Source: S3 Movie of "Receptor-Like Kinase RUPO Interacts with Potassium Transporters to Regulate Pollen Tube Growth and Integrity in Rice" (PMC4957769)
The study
The authors study RUPO, a rice member of the plant CrRLK1L receptor-like kinase family with a predicted transmembrane domain. They ask what it does in pollen, where in the cell the protein is found, and which proteins it works with.

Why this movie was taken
It is part of the subcellular localization work. Full-length RUPO fused to GFP, driven by a ubiquitin promoter, was transiently expressed in lily pollen by particle bombardment, and the pollen was germinated in liquid medium before observation. This movie shows the tip region of one lily pollen tube; a companion movie shows the shank region. It is a single grayscale panel, in which brightness is RUPO-GFP fluorescence, excited at 473 nm and collected by variable-angle TIRF microscopy (100× oil objective), which favours signal near the coverslip-facing surface. There are 50 frames; the printed clock runs from 00:00 to 00:11, apparently minutes:seconds (about 0.2 s per frame; the interval is not stated). Scale bar 5 µm.

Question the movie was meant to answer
How is RUPO-GFP signal distributed in the tip region of the pollen tube, and how does it behave over time?

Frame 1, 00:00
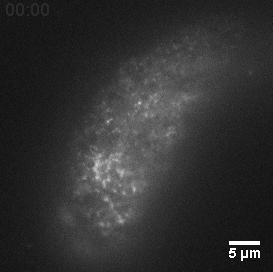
A pollen tube is a single cell that elongates only at its apex. In angiosperm pollen tubes generally, actin-based streaming carries organelles forward along the cortex and back through the core [PMC7744591]. Secretory vesicles collect near the apex and deliver membrane and wall material, while endocytosis retrieves the excess membrane. A receptor-like kinase such as RUPO should enter through the ER and Golgi, and its predicted transmembrane domain would hold it in whichever membrane it reaches. The experiment asks where RUPO-GFP sits near the tip and whether it stays put or keeps moving.

At the start, RUPO-GFP is unevenly distributed. Small puncta, some near the resolution limit, lie over a diffuse haze along the tube, and brighter patches and short chains crowd together roughly 10 µm behind what is probably the apex, the rounded end opposite the shank that leaves the field. This pattern suggests protein concentrated in membrane domains, in vesicles or other endomembranes just beneath the surface, or in both; a single frame cannot separate these. The dim extreme apex need not lack RUPO, since its dome curves away from the coverslip and out of the favoured illumination. Overexpression could also add internal signal: a tagged K+ channel bombarded into lily pollen appeared only in moving internal particles [PMC4322604]. Movement will be the useful test: stable spots would favour anchored membrane domains, whereas rapid displacement would favour trafficking compartments.

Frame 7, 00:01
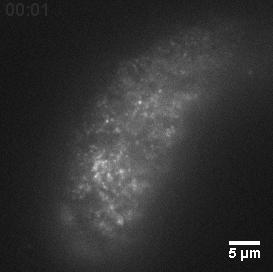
RUPO-GFP now shows three behaviours in the same tube. Within about a second, the crowded patches behind the apex rearrange: short chains break up, spots merge or fade, and the strand running toward the apex loses its continuity, yet the cluster as a whole keeps its place. Farther back, two compact puncta hold their positions in every frame, within roughly the resolution limit. Higher up the shank, a third punctum appears and runs apexward, covering about 1 µm in about a second.

The steady puncta fit protein held in the plasma membrane or in vesicles docked there. The runner is too fast and directed for a receptor diffusing in the plasma membrane, so it is probably a vesicle or other compartment carried along actin. The restless patches are more likely mobile endomembranes just beneath the surface, jostling and moving in and out of the illuminated layer, though none of these identities is tested here. The cluster shows no net transport like the runner's, so local movement or continual exchange of compartments seems more probable there. The tube's outline does not visibly advance, as expected over so short a time even if it is growing.

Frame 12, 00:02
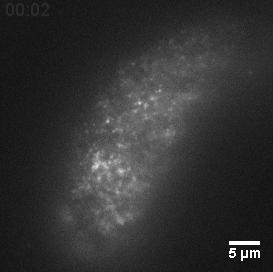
RUPO-GFP keeps its regional pattern while the compartments carrying it reshuffle. Behind the apex the cluster stays in place, but its brightest members regroup from one frame to the next. They briefly outline a loop that then breaks up, and a short curved structure on the tube's flank blurs into a diffuse patch. Neighbouring spots are so crowded that few can be followed individually, so local jostling cannot be told apart from compartments entering and leaving the thin illuminated layer.

The two steady puncta farther back still hold position after about two seconds, which strengthens the case for tethering, although a docked vesicle or an endocytic site could last at least this long. The punctum that ran apexward along the shank has stopped and now also holds to within about 0.3 µm, so a trafficking compartment can pause near the surface and look just as steady. Several additional spots become distinct beside one of the steady puncta, probably compartments arriving near the cell surface or brightening as they approach it. No fusion with the plasma membrane can be identified, and there is still no coherent flow toward or away from the apex.

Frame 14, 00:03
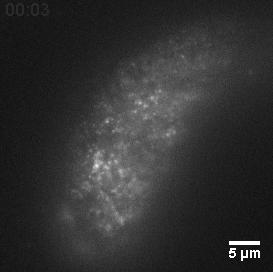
RUPO-GFP now marks a nearly straight strand about 6.5 µm long, lying obliquely across the tube between the crowded cluster and the apex. A row of beads has lain along this same line since the start, and over roughly half a second it fills in to become more continuous. Lateral diffusion of a plasma-membrane receptor would be far too slow to assemble such a line. More probably, membrane filled a track that was already there, either an ER tubule or a row of vesicles along an actin bundle, or the structure moved more fully into the illuminated layer. Without an ER or actin marker its identity stays open.

Within the cluster, the loop is gone, but its brightest spot stays nearly in place while its neighbours regroup, so some of its compartments are held longer than others. The two steady puncta farther back also keep their positions after about three seconds, though one looks fainter and less compact, so fixed position does not mean fixed content or depth.

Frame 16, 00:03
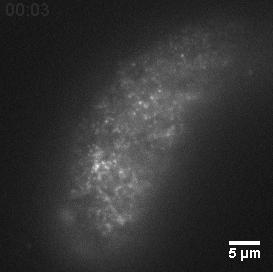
RUPO-GFP still marks the oblique strand near the apex. The strand keeps nearly the same line over roughly 0.4 s but becomes more beaded, with patches along it and a bright spot at its apical end. This persistence makes a chance alignment of vesicles less likely and favours a lasting support, such as an ER tubule or an actin bundle carrying membrane. Its uneven fading could come from redistributed cargo or parts tilting out of the illuminated layer; no bead can be followed travelling along it. On the flank farther back, a group of spots blurs into a short streak, probably another mobile endomembrane.

In the cluster, the brightest spot again stays put while its neighbours form a short row beside it. The two steady puncta now part ways: one remains compact, while the one nearer the flank opens into a short arc and loses about a quarter of its contrast. Its cargo may be spreading or its membrane changing shape or depth, which these frames cannot separate. Several puncta in the group farther back keep their relative positions, and the punctum parked nearer the shank brightens, so local restraint is not limited to the two steady sites.

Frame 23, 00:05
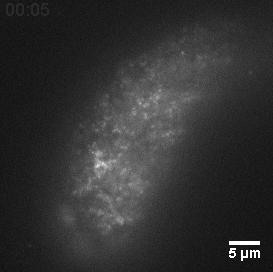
RUPO-GFP-bearing compartments keep remodelling around a few persistent sites. In the cluster, the row beside the brightest spot joins it into a branched patch that persists for about a second while its arms change shape. The patch could be linked ER, or vesicles gathered at an actin or docking site; its stable base with shifting arms suggests tethered membrane. Toward the apex, neighbouring spots briefly outline a ring about 2 µm wide, which breaks up within roughly half a second. This again suggests crowded, mobile endomembrane rather than fixed plasma-membrane domains.

The oblique strand still follows much of its earlier line, supporting a lasting scaffold. Farther back, the flank streak weakens into separate spots and the central puncta blur together, though several keep their places. One of the two steady puncta, the one nearer the flank, fades into the background within about half a second and does not return here, so its site had a life of only a few seconds; release, internalization or a move out of the illuminated layer could each explain it. The punctum nearer the shank drifts about 0.4 µm over 1.6 s while others hold, so it is loosely confined rather than anchored. The cluster still shows no net movement toward or away from the apex.

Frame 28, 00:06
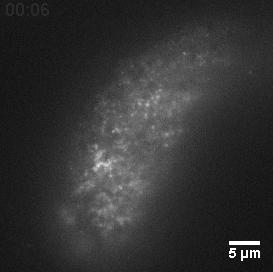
RUPO-GFP-bearing membrane in the cluster remodels while staying attached to roughly the same site. The branched patch briefly closes into a ring about 1.5–2 µm across, which opens within roughly 0.2–0.4 s. Its arms then spread into a jagged, branching chain about 5 µm long. This apparent continuity favours connected membrane, such as a cortical ER network, over loose vesicles, but closely packed vesicles on actin could look the same.

Nearer the apex, the oblique strand is no longer distinct and gives way to diffuse patches, with an arc nearly 3 µm across curving where its upper part lay. Its line had carried signal from the start until about 00:05, so the support lasted at least five seconds before it was remodelled, left the illuminated layer or lost its membrane.

Farther back, several central puncta sharpen again at their former positions, so their earlier blurring did not mean those sites were lost. They fit plasma-membrane domains or docked compartments. The punctum nearer the shank shifts about 0.3 µm sideways, still wandering close to the place where it stopped.

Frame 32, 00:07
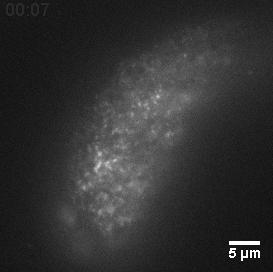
RUPO-GFP-bearing membrane in the cluster stays at the same site while its connections loosen. Over about 0.8 s, the jagged chain first keeps its bright base as its lateral arm straightens. The base then separates from that arm, leaving two short segments with a dim gap between them. A cortical ER network could do this if a link thinned or dipped out of the illuminated layer, but a row of vesicles drifting apart is just as plausible, so the apparent continuity noted earlier is weaker evidence for ER.

Toward the apex, a diffuse streak on the flank resolves into compact spots, one of which stays nearly in place for roughly half a second. These are probably compartments pausing at or nearing the cortex; no exocytosis can be seen.

Farther back, several central puncta keep their positions although their relative brightness changes. The punctum nearer the shank turns back apexward by about 0.3 µm, which leaves it within half a micrometre of where it was about four seconds earlier. It is wandering around one place rather than creeping steadily in one direction.

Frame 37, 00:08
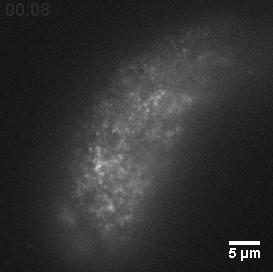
RUPO-GFP-bearing membrane in the cluster reconnects at the same site. Over the first 0.6 s or so the gap between the bright base and the lateral arm fills in, and by the end the patch is branched but more granular. Repeated opening and closing at one base fits a tethered, dynamic membrane such as cortical ER, although vesicles regrouping around an actin or docking site remain possible.

Toward the apex, the flank spot that had paused fades, while a diffuse patch condenses into a bright spot that holds for about half a second. Compartments probably enter and leave the illuminated layer here, since no lasting flow is visible.

Farther back, the remaining steady punctum, which has kept its place for nearly eight seconds, vanishes from one frame to the next while its neighbours regroup into a short row. So abrupt a loss argues against gradual bleaching; departure from the surface, uptake or a merger with a neighbour could explain it. The punctum nearer the shank leaves the place where it had wandered and moves about 0.8 µm obliquely toward the flank, mostly in the later half of the interval. The base of the cluster stays put meanwhile, so drift of the whole tube is unlikely, and the renewed run favours a mobile compartment, perhaps on actin, over a fixed plasma-membrane domain.

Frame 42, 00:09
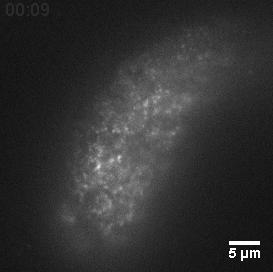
RUPO-GFP-bearing membrane in the cluster goes through another cycle of joining and parting at the same place. For about 0.4 s the lateral arm is a nearly smooth line joined to the bright base. A dim gap then opens beside the base, and the arm beads into separate spots, brightest at its outer end. Parting twice along much the same line suggests a lasting support, probably an actin bundle or a cortical ER tubule. The beading could be vesicles bunching, or a tubule thinning or tilting out of the illuminated layer.

Toward the apex, the bright spot that had held disperses and a ragged ring about 3 µm across appears where an arc of similar size lay a few seconds earlier. A curved shape recurring at one place suggests a lasting body or loop that is unevenly lit or filled, rather than a chance grouping of spots.

Farther back, some central puncta keep their places while neighbours brighten into a row across the tube, probably compartments reaching the cortex. The punctum nearer the shank keeps moving toward the flank, covering about 0.7 µm in roughly a second while it dims by about a third. This continues the run that began about a second earlier. Such stop-and-go motion fits a trafficking compartment that pauses at the cortex and then moves on, and the dimming may mean it is also tilting away from the coverslip along the tube's curved side.

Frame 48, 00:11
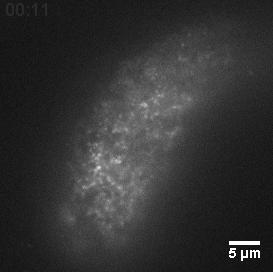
RUPO-GFP-bearing membrane in the cluster keeps its anchor site but changes its connections. The lateral arm condenses into two compact spots, and over about a second these fade and merge into a small, diffuse patch, while the bright base hardly moves. By the end, granular chains spread from beside the base toward the apex, one reaching between 4 and 5 µm. Vesicles regrouping along actin, or cortical ER tubules bending into the illuminated layer, could both do this.

The ring nearer the apex stays recognisable for roughly 0.6–0.8 s, although its outline changes, and then breaks into grains. It outlasts the smaller rings seen earlier in the cluster and beside it, and may be membrane around a larger organelle or an ER loop.

Farther back, the row across the tube briefly smooths into a bar at the same place. The punctum nearer the shank has paused again: it stays dim but keeps within about 0.3 µm of the place its run had reached. Locally restrained sites therefore coexist with mobile compartments, still without net flow.

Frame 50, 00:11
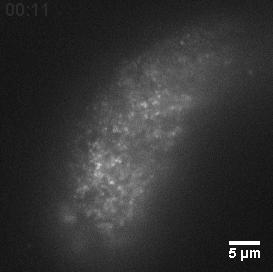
RUPO-GFP-bearing membrane in the cluster breaks up once more over about 0.4 s, without leaving its anchor site. The chain running from beside the base toward the apex separates into distinct spots lying along much of its former line, while the flank chain shortens and blurs. The base itself now shows two adjacent bright spots. Breakup in place suggests that vesicles had gathered along a shared support, probably actin, although a cortical ER tubule dipping partly out of the illuminated layer would look the same.

Farther back, the central puncta sharpen but keep their positions. The punctum nearer the shank brightens and advances about 0.3 µm more in the direction of its last run while those puncta stay put, so tube drift is unlikely. Its earlier dimming was therefore probably a change of depth rather than fusion or bleaching.

Across the 11 seconds, RUPO-GFP near the tip occupies both locally restrained sites and rapidly remodelling structures, with at least one compartment making directed runs between pauses, but without visible net flow. Without membrane markers, its share in the plasma membrane remains unresolved.

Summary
A pollen tube delivers membrane to its growing apex by secretion and recovers the excess by endocytosis. RUPO-GFP, carrying a predicted transmembrane domain, should travel on these membranes. From 00:00 it marks puncta over a diffuse haze, crowded roughly 10 µm behind the probable apex. That cluster keeps its place for 11 s while its members regroup within fractions of a second. An oblique line nearer the apex carries beads from the start, sharpens into a strand about 6.5 µm long at 00:03 and loses definition after about 00:05, probably an ER tubule or membrane lined up along actin. From about 00:05 to 00:11 branched patches, rings and chains repeatedly form and part around one bright base, and an arc or ring about 3 µm across recurs where the strand had been. Farther back, a group of puncta persists, but its two steadiest members are lost, one just after 00:03 and the other near 00:08. One punctum in the shank runs about 1.5 µm apexward at roughly 1.3 µm/s around 00:01, wanders within about half a micrometre until nearly 00:08, then runs another 1.5 µm toward the flank and pauses. The base of the cluster holds meanwhile, so tube drift is unlikely. No net flow or apical advance is visible. Local tethering combined with rapid remodelling and occasional directed runs explains this best.

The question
The movie answers the question partly. RUPO-GFP is clearly uneven and dynamic: it forms puncta, short chains and transient networks concentrated behind the apex, over diffuse signal. The overall pattern persists from 00:00 to 00:11, while its fine structure differs at 00:03 (strand), 00:06 (branched chain), 00:08 (reconnected patch) and 00:11 (separate spots). Total signal does not fall, so bulk bleaching does not drive these changes. Some sites stay put and others move. The movie does not establish plasma-membrane localization, because variable-angle illumination also reaches membranes just beneath the surface. Nor does it show exocytosis, endocytosis or absence from the extreme apex, which curves away from the coverslip. Overexpression in lily is a further limit, since another tagged membrane protein bombarded into lily pollen was seen only in internal particles [PMC4322604].

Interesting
1. The cluster's bright base remains within about a micrometre of one site for 11 s while its branches reconnect. This could be an ER–plasma membrane contact or an actin-bound docking site. I am confident of the persistence, not of the identity. Co-imaging ER, actin and plasma-membrane markers, with latrunculin B, would test it.

2. Both early steady puncta have finite lives. One opens into a short arc and fades within about a second after 00:03; the other vanishes between two frames near 00:08. They could be endocytic sites or docked vesicles: in Arabidopsis, clathrin-mediated uptake in pollen tubes occurs mainly in the subapical membrane and sorts the related ANXUR kinases [PMC6158268]. I am confident of the losses, much less of the cause, since a depth change would look alike. Dual-colour imaging with clathrin or exocyst markers, plus lifetime tracking, would help.

3. The apical edge of the focused signal moves by less than about 0.4 µm in 11 s, whereas growing lily tubes average 0.16 µm/s, or nearly 2 µm in that time [PMC6092427]. The tube may be paused, slow or stressed, or RUPO overexpression may affect growth. Confidence is moderate, because the extreme apex is out of focus. Longer brightfield-plus-fluorescence movies with free-GFP controls and graded expression would test this.

